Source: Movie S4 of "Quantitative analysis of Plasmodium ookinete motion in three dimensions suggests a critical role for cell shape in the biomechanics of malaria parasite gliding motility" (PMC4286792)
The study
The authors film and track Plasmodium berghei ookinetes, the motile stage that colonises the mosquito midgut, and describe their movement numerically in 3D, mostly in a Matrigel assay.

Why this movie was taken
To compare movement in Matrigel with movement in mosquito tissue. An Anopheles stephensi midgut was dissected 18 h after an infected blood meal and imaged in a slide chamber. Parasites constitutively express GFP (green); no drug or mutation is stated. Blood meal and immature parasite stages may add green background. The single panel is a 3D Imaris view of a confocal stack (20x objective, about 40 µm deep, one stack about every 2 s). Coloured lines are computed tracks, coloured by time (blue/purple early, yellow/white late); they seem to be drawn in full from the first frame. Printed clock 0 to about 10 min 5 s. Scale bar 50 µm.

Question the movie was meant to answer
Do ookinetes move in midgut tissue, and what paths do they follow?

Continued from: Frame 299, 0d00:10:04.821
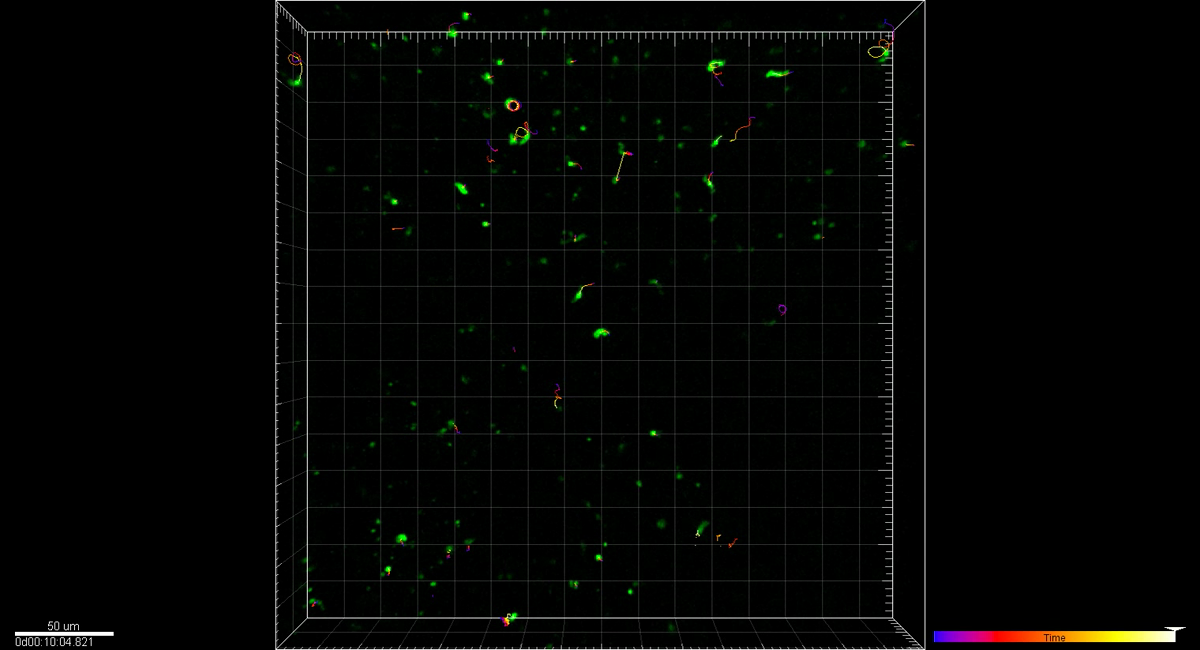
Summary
*Plasmodium berghei* ookinetes glide as single cells without cilia or flagella. In other work, an actin–myosin motor beneath the surface pulls on secreted adhesins. Here, 18 h after feeding, a subset glided at roughly 2–8 µm/min, mostly along curves, close to the 5–7 µm/min reported in blood meal and Matrigel (PMC2742896, PMC3402405).

One parasite in the upper cluster circled a ring about 6 µm wide throughout, nearly five turns of about 2 min each, with almost no net displacement. The lone looper also circled to the end, on an orbit that shifted a few micrometres. The winding-path cell crept at first, set off between about 3 and 4 min, then travelled at uneven speed, ending roughly 25 µm from where it began, several micrometres of which could be drift. The corner parasite rounded a small loop by 5.3 min and then a wider one; the left-edge parasite circled for more than 6 min, then left for a straighter path.

Many bodies did not glide. They drifted slowly, typically 2–6 µm over ten minutes and up to about 9 µm in one region, in directions that differed across the gut. Drift can therefore mimic slow creeping, but not loops or bursts of several micrometres in a minute. The upper mid-field crescent moved about 8 µm relative to its neighbours, so it was gliding slowly.

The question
The movie answers this partly. Ookinetes clearly move in the dissected midgut: comparing 0:00, 5:16 and 10:04 shows the winding-path cell advancing far more than its neighbours. Their paths include tight circles (ring parasite, every frame shown), wide loops (corner parasite, 7:50), winding travel, and circling followed by straighter travel (left-edge parasite, 7:50 and 10:04). Live imaging elsewhere describes stationary rotation, spiralling and straight segments, and ookinetes circling on the luminal surface (PMC7471008).

The three-dimensional path is less clear. The ring parasite stayed in place in this perspective view, where a large change of depth should displace it, so a long corkscrew along the line of sight is unlikely. Other paths may still be helical, and some tracks break or may be mislinked. The gut is unlabelled, so the movie does not show whether cells moved in lumen, blood meal or epithelium. The Matrigel comparison needs other data.

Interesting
First, individual ookinetes change path type: the left-edge parasite circled, then ran straighter. On gels, ookinetes circle on soft substrates and run straighter on stiff ones (PMC8033522), so local stiffness, grip or obstruction may decide whether gliding carries a cell anywhere. I am fairly sure of the switch but not its cause. Tracking in guts with labelled tissue would test this.

Second, all five circling cells (ring parasite, its neighbour, lone looper, corner and left-edge parasites) turned clockwise in this view. That suggests a built-in asymmetry, probably in the pellicle, and perhaps cells gliding on surfaces that face the same way. Five cells is few, and not every bend went that way. Counting turns in many guts, and in mutants with altered pellicle shape, would test it.

Third, abrupt fading is weak evidence for diving. Detected cells are brightened by the software, so brightness steps when a track starts or ends; the lone looper lost its track yet kept circling. Only the parasite below the mid-field crescents nearly vanished, in the last half minute. It could have changed depth, tilted or, less likely, lysed. Raw stacks with membrane-labelled epithelium and a viability dye would decide.

